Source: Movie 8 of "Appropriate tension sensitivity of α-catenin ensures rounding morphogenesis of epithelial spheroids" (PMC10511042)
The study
The authors seed dispersed human epithelial cells into non-adhesive, V-bottomed rectangular microwells, so that the starting shape of the cell mass is set by the well. They film the mass in suspension culture and test what α-catenin, its mutants and inhibitors do to its shape over time.

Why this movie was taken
It tests the role of actin dynamics. The cells should be R2/7 (an α-catenin-deficient subclone of the colorectal cancer line DLD-1) stably expressing wild-type α-catenin, labelled WT. Left panel: cytochalasin D (CytoD, inhibits actin polymerization; 2 µM in the methods). Right panel: jasplakinolide (Jasp, inhibits actin depolymerization; 10 µM). Each panel shows three complete elongated microwells from above; there is no untreated panel. Phase contrast, no fluorescent marker. The clock (h:min) runs from 00:00 to 48:00; 289 frames, so about 10 min apart. Scale bar 200 µm.

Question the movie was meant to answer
What happens to the outline and shape of the cell masses over 48 h when actin polymerization or depolymerization is inhibited?

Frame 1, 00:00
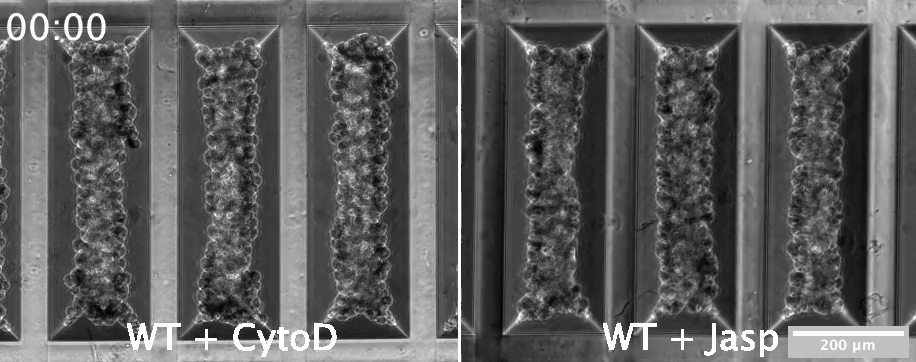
Each microwell holds a few hundred or more DLD-1-derived epithelial cells that can hold on only to one another, because the wall is non-adhesive. Such cells normally bind through E-cadherin, whose cytoplasmic tail carries β-catenin and α-catenin. α-Catenin couples this complex to F-actin and, in other work, is activated under tension to recruit vinculin and strengthen the link (PMC4843013). Restoring wild-type α-catenin to R2/7 cells should therefore let them compact, flattening against their neighbours and pulling the mass toward a smoother, rounder shape. The drugs test whether that needs actin turnover: cytochalasin D caps barbed ends and blocks filament growth, whereas jasplakinolide stabilises filaments and can also promote their assembly (PMC3511387), so it does more than block disassembly.

At the start, the cells have been gathered but not yet visibly moulded into a tissue. All six masses are rods roughly 500 µm long and 100 µm wide, a shape set by the well, with cells still reaching into its corners. Rounded single cells bulge from every margin, so surface cells have not been drawn into a common smooth boundary. One jasplakinolide rod is somewhat flatter-edged than the rest, perhaps from seeding or early drug action. This movie has no untreated panel, so within it later differences can be compared only between drugs.

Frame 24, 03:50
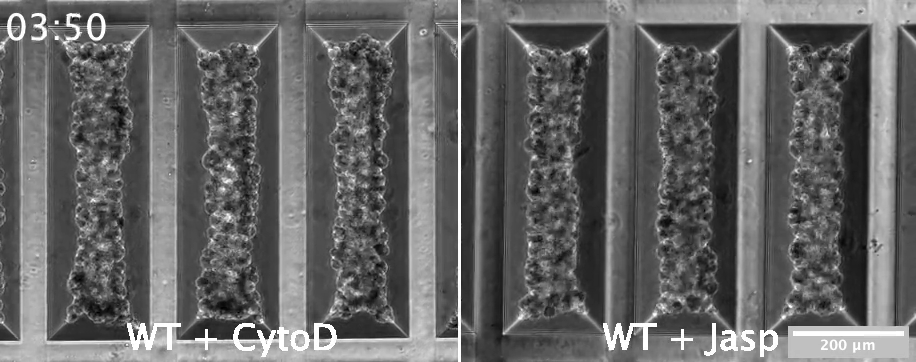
Neither drug-treated population has compacted in nearly four hours: the cells hold together, but the masses keep the shape of the well. All six are still rods of almost their starting length, with cells still reaching into the corners, and single rounded cells still bulge from every margin. The changes are small. The clump on the side of one cytochalasin D rod settles against the mass within the first 40 minutes, and the rods become about 1–5% narrower under both drugs. This could be loose cells packing down the V-shaped floor, without active contraction.

The fine grain of the interiors softens slightly, but under cytochalasin D at least as much as under jasplakinolide, so it gives no sign of a drug-specific change in packing; focus may contribute. The jasplakinolide rod that began with the flattest edge keeps it. Cadherin contacts can probably form under both drugs, but the cortical remodelling needed to spread them and smooth the surface is not evident yet.

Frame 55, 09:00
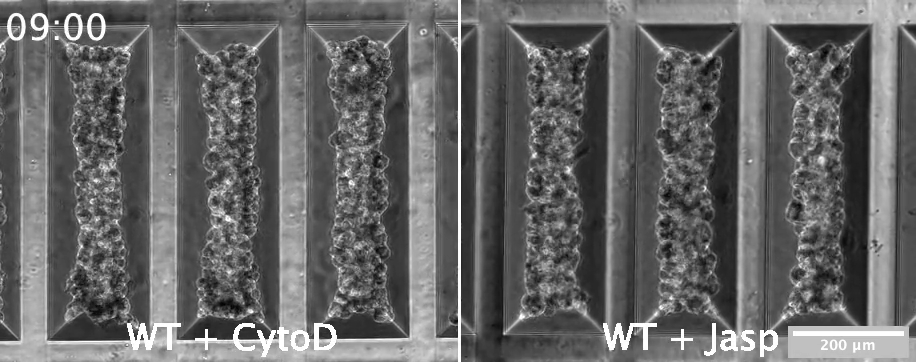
Neither population has begun to shorten markedly or round up by nine hours, so cell–cell adhesion is holding the masses together without yet reshaping them as a whole. All six rods keep nearly their full length, with flared ends still reaching into the well corners and rounded cells along every margin. In the study's companion movie, untreated DLD-1 masses and masses with full-length α-catenin in similar wells have mostly lost half or more of their length by this time.

Under jasplakinolide, the change is local. On one rod, a marginal cell or small cluster gradually protrudes from the side while the outline beside it notches inward; elsewhere the margins are about as uneven as before. Neighbours may be drawing together in small groups, since myosin can still pull on stabilised filaments, but swelling or loosening surface cells would look similar.

The cytochalasin D rods change more as wholes: they are 3–9% narrower than at the start, and their outlines enclose 4–8% less area, against 0–3% less under jasplakinolide. Cells are probably still packing together down the sloping walls, with at most weak residual contraction.

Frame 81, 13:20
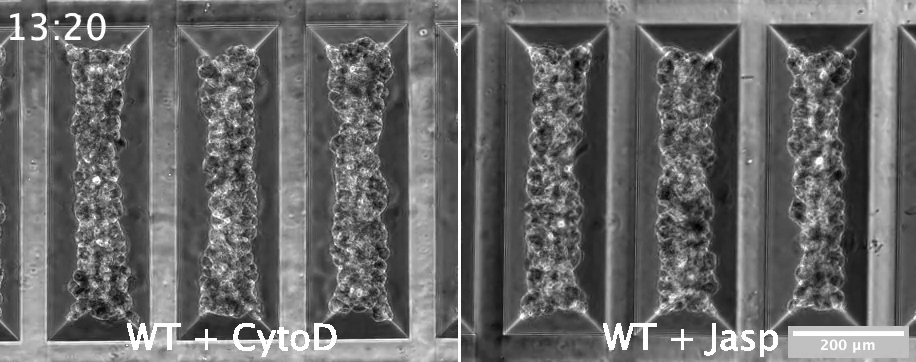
Both populations remain adhesive but not rounded at 13:20: all six rods keep nearly their full length, reach into the well corners and have rounded cells along their margins. Cohesion therefore persists without whole-mass rounding. The cytochalasin D outlines now enclose 7–9% less area than at the start, a slow tightening that leaves the rod shape intact; the jasplakinolide rods have lost only 1–4%.

The clearest local change is also under cytochalasin D. In one rod, a protruding cell sinks back and the cells below it form a broader lobe on one side between about 10:30 and 11:10, with a notch above it; both persist to 13:20. Cells have probably slipped or regrouped locally, perhaps through residual cortical tension or contacts giving way. Cell swelling or failed cytokinesis, a known effect of cytochalasin D, could add bulk, but no division is resolvable.

The jasplakinolide lobes neither merge nor deepen clearly, which weakens the idea of progressive drawing-together into groups. A few compact, bright spots persist in both conditions, possibly dying cells, though phase contrast cannot establish that.

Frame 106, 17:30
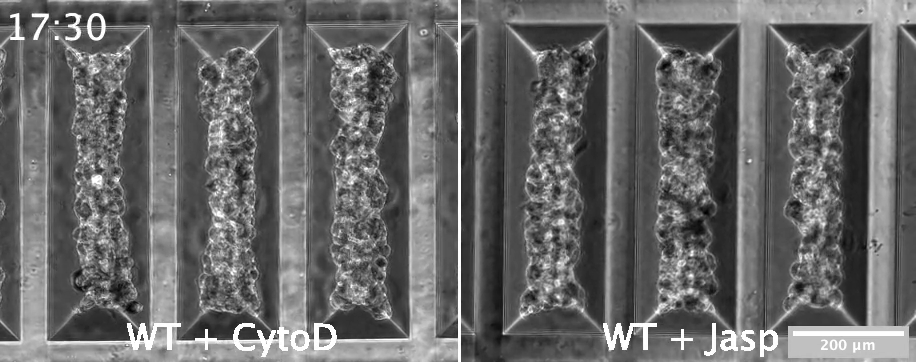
Both populations still hold together without rounding, but the cytochalasin D cells have drawn in a little from the ends. One rod's lower end withdraws about 20 µm from the end wall between 13:20 and 17:30, and another's two ends retreat by about 10 µm each. The three rods are now roughly 4–5% shorter and 9–12% smaller in outline than at the start, while jasplakinolide rods are almost unchanged. Residual tension in a weakened cortex could do this, as could cells slipping down the end slopes; either way it is far from compaction.

Under cytochalasin D, one rod's lateral lobe and the notch above it persist, while cells near the end of another bulge outward as dark clusters. Surface cells are probably slipping or swelling where cortical tension is too weak to hold them flush. A small dark body leaves that second rod's side between 14:00 and 14:40, either shed or absorbed. Its bright spot stays in place and enlarges over four hours, too long for an ordinary mitotic rounding, so a dying cell or small cluster is more likely.

Under jasplakinolide, one rod becomes notched below a marginal lobe from about 14:40, narrowing there by 17:30. This partly revives the idea of local drawing-together, which the last note had weakened. Myosin pulling on stabilised filaments could cause it, but so could cells losing contact and shifting away.

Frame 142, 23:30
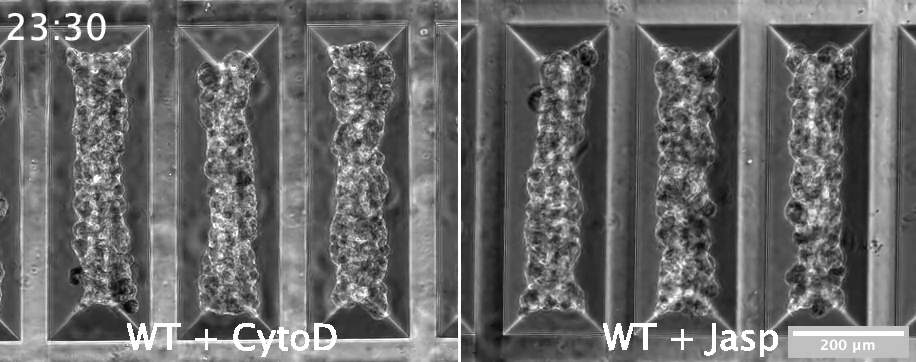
Nearly a day in, cells in both populations still adhere without drawing the masses into spheres. The cytochalasin D rods remain about 5% shorter than at the start, but two of the three have begun to widen again, so their slow tightening has stalled; the jasplakinolide rods keep close to full length. Individual surface cells are losing their close fit with neighbours. Under jasplakinolide, a dark cell or small cluster on one rod's flank rounds outward from about 21:30 and stays attached to 23:30, while another stands out at that rod's upper corner. Under cytochalasin D, a dark body near one rod's lower end likewise comes to hang from the margin, and the cleft between two end lobes of the neighbouring rod looks clearer. Poor cortical tension or weakened contacts could leave such cells unspread; extrusion of dying cells is also possible.

The jasplakinolide notch noted earlier becomes shallower as cells occupy it, arguing against steady local contraction. The enlarged bright spot under cytochalasin D shrinks by 19:30, so its brightness alone was weak evidence of death.

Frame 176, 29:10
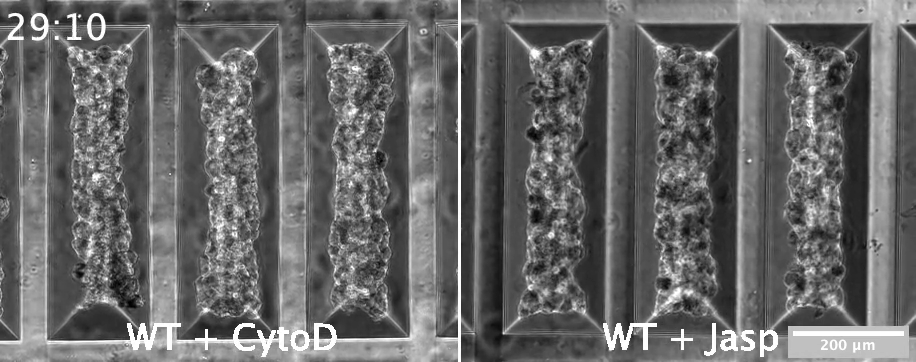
Cells in both populations still adhere without contracting the masses: past 29 hours all six rods keep nearly full length and scalloped margins, although some cytochalasin D ends no longer fill their well corners. All six are slowly widening, to about 99–107 µm. The cells may be growing or swelling, or the masses may be slackening; tightening by cortical tension would do the opposite. Turnover at the surface continues without smoothing it.

Under jasplakinolide, the dark cell or cluster on one rod's flank persists to about 27:20, then loses its darkness by 28:10, leaving pale, thin-outlined rounded bodies there at 29:10. It has probably lysed or fragmented, though it may have partly rejoined its neighbours. Just below it, another dark cell emerges by 27:20 and stays at the margin. More dark patches also appear inside the jasplakinolide rods from about 27:20, perhaps from cell death or denser packing, though focus could contribute.

Under cytochalasin D, the body that hung from one rod's lower flank settles closer to the mass by 25:20, so it was not being steadily extruded. A different dark cell appears beside another rod's waist from about 27:20. Residual adhesion can thus hold displaced cells, but no coordinated tension across the mass is evident.

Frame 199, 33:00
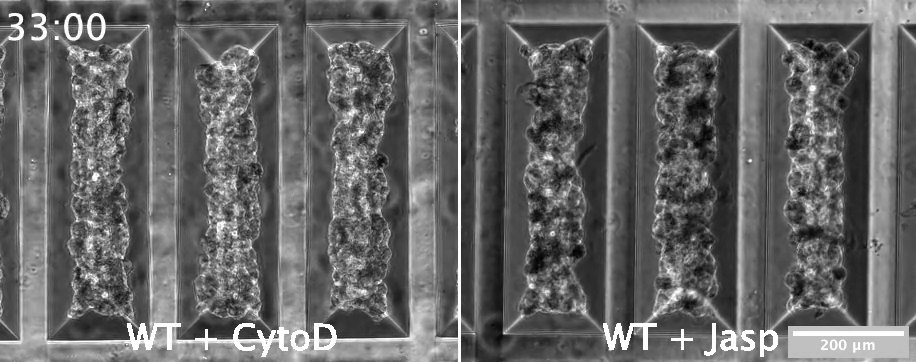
Cells in both populations stay cohesive without contracting the masses: at 33 hours all six rods keep nearly full length and scalloped margins. Under cytochalasin D, the largest change is abrupt. One rod's lower end, skewed toward one side with dark cells at its corner and flank, straightens and extends about 15 µm back toward the end wall, almost entirely between 32:30 and 32:50. This reverses much of its earlier withdrawal. After hours of little change, it looks more like passive slipping of a loosely held block than contraction or active spreading. The neighbouring rods and the wells do not jump with it, which argues against a general disturbance, though one confined to this well is possible. The dark cell at another rod's waist persists, and a similar one stands out on the middle rod's flank by 33:00.

Under jasplakinolide, dark patches spread and partly join inside the rods, roughly doubling since 29:10 to cover about 8–16% of each, against 1–3% under cytochalasin D. Their persistence makes focus alone less likely, but dense packing and cell death remain indistinguishable. On one rod, a flank cell darkens and rounds by about 30:30 and stays attached, while the dark cell higher on the opposite flank fades toward its neighbours after 31:00.

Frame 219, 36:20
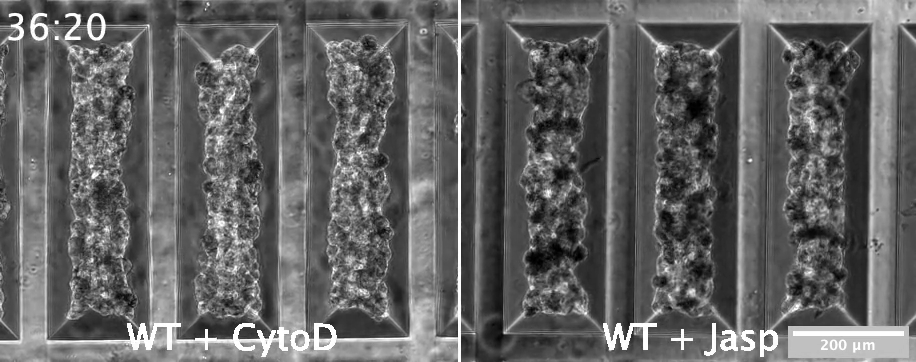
Cells under both drugs still adhere without contracting the masses: at 36:20 all six rods keep nearly full length and scalloped margins.

Under jasplakinolide, some interior darkening now takes the form of bands crossing the rods. In the third rod, a thin band already partly present at 33:00 darkens and extends gradually until about 35:20, where the rod was notched earlier in the movie, with the cells below it forming a rounded block. In the first rod, two bands extend over the same hours: a low one beside a notch, which comes to span most of the width, and another higher up. Such bands could be seams or clefts between locally cohesive groups, perhaps drawn together by residual myosin pull on stabilised filaments. The groups do not visibly separate, however, and a layer of dense or dying cells could look similar. The dark cell low on the third rod's flank becomes less prominent, so it was probably not being steadily extruded.

Under cytochalasin D, a rounded dark cell or cluster emerges at one rod's upper end by 34:10 and remains, while the waist cell persists. A single dark patch also develops inside the first rod by 36:20. Displaced cells are still held but not drawn flush.

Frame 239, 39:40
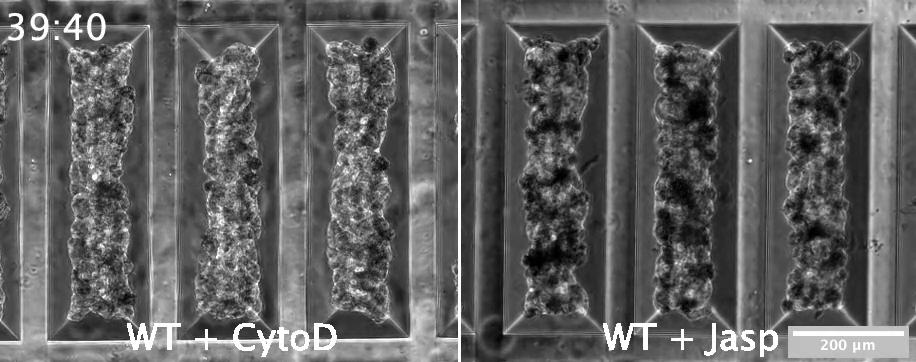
Under jasplakinolide, the cells keep reorganising inside masses that still do not contract as a whole. On the third rod, a patch near the flank gradually darkens from about 36:20 and becomes a compact, rounded spot by 39:10. The crossing band lower in the same rod deepens most near its middle, while the block below stays attached. In the first rod, by contrast, the low band keeps extending until it is dark across almost the whole width. In the middle rod, central and flank patches also deepen and enlarge. Bands that fill in or deepen without the groups beside them moving apart weaken the reading of them as seams between groups pulling away from each other. Cells may be clustering locally through residual myosin pull on stabilised filaments, but thicker packing or pockets of dying cells would also look dark.

Under cytochalasin D, the cells change much less: the displaced cells at one rod's waist and upper end stay attached, and interiors mostly keep their fine grain. The dark patch inside the first rod persists, however, and the third rod's lower flank begins to darken. The drugs thus differ increasingly in internal texture, with about 22–33% of each jasplakinolide rod now dark against some 2–6% under cytochalasin D, yet all six rods keep nearly full length and scalloped margins, without evidence of tension coordinated across the mass.

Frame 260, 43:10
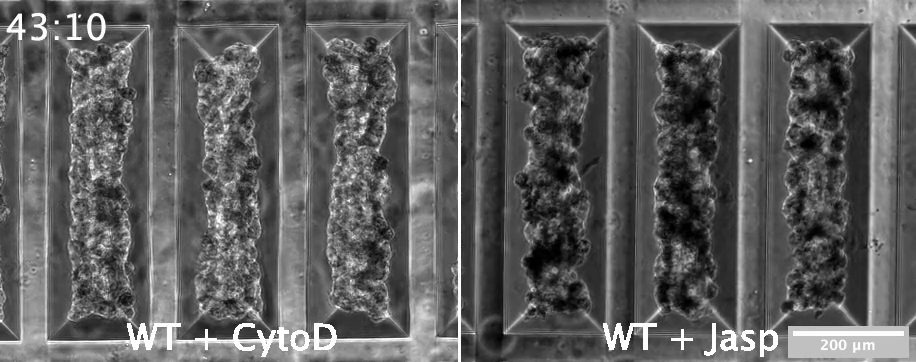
Under jasplakinolide, cells keep reorganising inside masses that hold their rod outline. In the middle rod, separate dark patches deepen and join into an irregular oblique zone by about 42:00, beside a lighter region with fine grain. In the first rod, the low dark zone still reaches one flank and broadens upward, while the small bright body above it fades between about 41:20 and 42:40. The compact dark spot beneath this rod's opposite flank, present since about 35:20, stays put, as does the thin band of the third rod.

Joining patches without narrowing or separation of the rod fit progressive packing or spreading cell death better than clefts pulled open by myosin, but phase contrast cannot decide between them.

Under cytochalasin D, the displaced cells at the waist and upper end remain attached. The interiors change far less, with one darkening patch on the third rod's lower flank, clear by 41:30. All six rods keep nearly full length and scalloped margins, so adhesion continues without tension coordinated across the mass.

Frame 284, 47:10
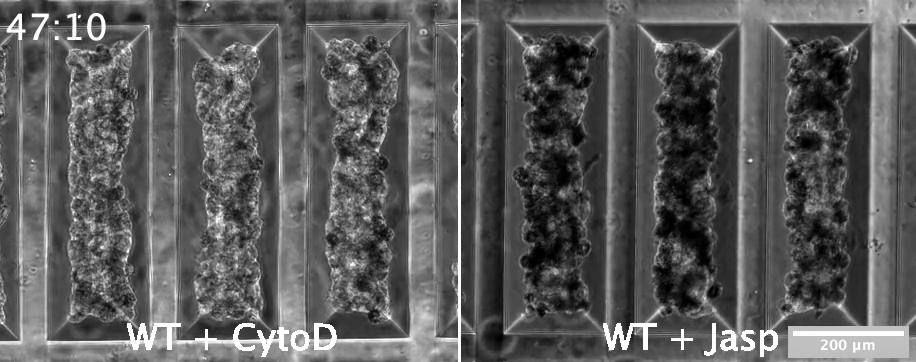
Near the end of the 48 h, cells in both populations still adhere without contracting the masses: all six rods are about as long as at the start and, after their slow widening, some 5–18% wider, at 107–114 µm. That is the opposite of tightening, and suggests cell growth or swelling, or a slackening mass; in other work cytochalasin D also left spheroids with a larger projected area than controls (PMC6361217).

Under jasplakinolide, surface cells keep losing their close fit. On the first rod, a dark cell or small cluster on the flank stands out by 44:30–45:10 and stays attached, while a cell lower on that flank rounds up against the margin. Another dark cell comes to protrude near the middle rod's lower end. Inside that rod, pale grain above the oblique dark zone dims by about 45:10, but the rod does not narrow there. This fits continued packing or cell death better than a cleft being pulled open.

Under cytochalasin D, darker patches now also appear near the third rod's waist, adding to the one on its lower flank.

Both actin disruptions thus coincide with cohesion without compaction, probably because cells cannot remodel their cortex and junctions together. Without an untreated panel, and with possible toxicity, this movie alone cannot prove it.

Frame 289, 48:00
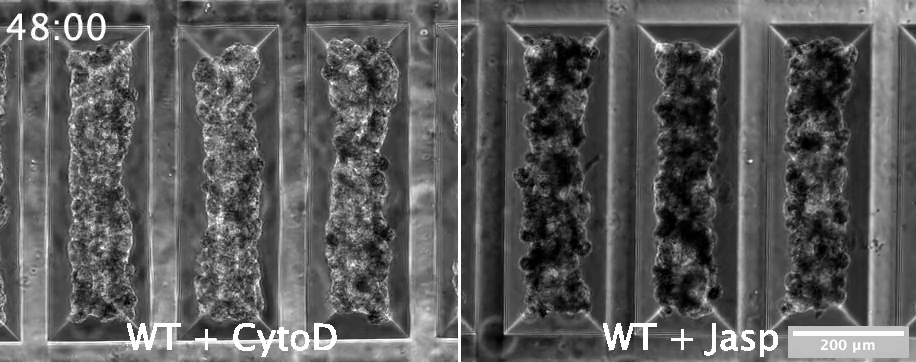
The cells do not visibly change the shape of any mass in the last 50 minutes. All six masses end at 48:00 as rods roughly 500–540 µm long and 107–115 µm wide, with scalloped margins. The displaced cells at the cytochalasin D waist and on the jasplakinolide flanks stay attached, and the dark zones inside the jasplakinolide rods stay in place, with only slight shifts in grain.

Over two days, then, cells under either drug hold together but never round up, even though they should carry wild-type α-catenin. Adhesion and the α-catenin link are probably not enough on their own. Cells also seem to need filaments that can both grow and disassemble, so that cortex and junctions can be rebuilt together. The darker jasplakinolide interiors suggest the two drugs affect the cells differently, perhaps through packing or death. Toxicity could also prevent compaction, and viability or washout controls are needed to separate it from lost actin turnover.

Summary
Epithelial cells gathered in a non-adhesive well can grip only one another. In other work, α-catenin links E-cadherin–β-catenin to F-actin and is activated by tension to recruit vinculin (PMC4843013), so cortical tension can pull neighbours together and round up a mass. Here neither drug-treated population does this. From 00:00 to 48:00 all six masses stay rods about 500–540 µm long and 100–115 µm wide, with rounded cells along scalloped margins. In the study's companion movie, untreated DLD-1 masses and R2/7 masses with full-length α-catenin shorten to about 150–190 µm by some 13 h. R2/7 without α-catenin also stays elongated there, but spreads into loose cells, which the drug-treated rods do not. The V-shaped floor also gathers cells, so cohesion is inferred rather than tested directly.

The whole-mass changes are small. Cytochalasin D rods lose about 10–12% of their outline area and 5–6% of their length by roughly 15–25 h; jasplakinolide rods lose at most about 4% of either. All six then widen, ending 5–19% wider than they began. Locally, under cytochalasin D, a lateral lobe and notch form by about 11:10, one rod's lower end shifts abruptly at 32:30–32:50, and displaced cells remain at the margin to the end. Under jasplakinolide, flank cells stand out from about 21:30, and dark patches appear from about 27:20 and spread and join through 48:00. Cells probably need filaments that can both grow and disassemble to rebuild cortex and junctions together, but toxicity could also block compaction.

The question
When either actin polymerization or depolymerization is inhibited, the masses keep the elongated outline set by the well for 48 h. They neither shorten substantially nor round up, and their margins stay lobed. Cytochalasin D rods shrink slightly and then recover; otherwise only slow widening and local lobes, notches and end corners change. Comparing 00:00 with 13:20, 29:10, 39:40 and 48:00 shows this in all six rods. The movie answers the descriptive question clearly, but the causal one only partly. It has no untreated panel; the companion movie supplies one from separate wells and makes a drug effect likely, but without viability or washout data lost actin turnover cannot be separated from toxicity. Jasplakinolide can also promote assembly, so its effect is not purely blocked disassembly. The role of myosin is not tested here: in the movie listed as myosin II inhibition, wild-type masses still shorten to about 200 µm within 10 h, although its panels do not name the inhibitor.

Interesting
1. Jasplakinolide interiors darken far more than cytochalasin D interiors (29:10, 39:40, 48:00), with about 40–60% of each rod dark at the end against 4–11%. Cells may be dying or packing more thickly. I am confident of the difference, not of its cause. Live/dead and cleaved caspase-3 staining, with confocal sections for thickness, would separate these.

2. Cytochalasin D rods tighten slightly, then re-expand, and jasplakinolide rods widen too. Early packing or weak residual contraction may give way to cell growth, swelling or loosening contacts; in other cell lines, modelling suggested that cytochalasin D at least doubles the chance that neighbours unbind (PMC6361217). I am confident of the direction, not the cause. Volume imaging with labelled nuclei would test it.

3. Displaced surface cells stay at the margin for many hours, as at one cytochalasin D waist from about 27:20 to 48:00. Residual cadherin adhesion may hold cells that cortical tension cannot draw flush, though gravity could keep them there. E-cadherin blocking, calcium chelation or gentle agitation would test adhesion; viability dyes would identify dying cells.

4. One cytochalasin D rod's lower end, which had withdrawn about 20 µm by 17:30, extends back about 15 µm at 32:30–32:50 while its neighbours stay still. A weakly bound block may have slipped passively; confidence in the cause is low. Faster imaging with tracked nuclei, and force measurements on the masses, could test this.

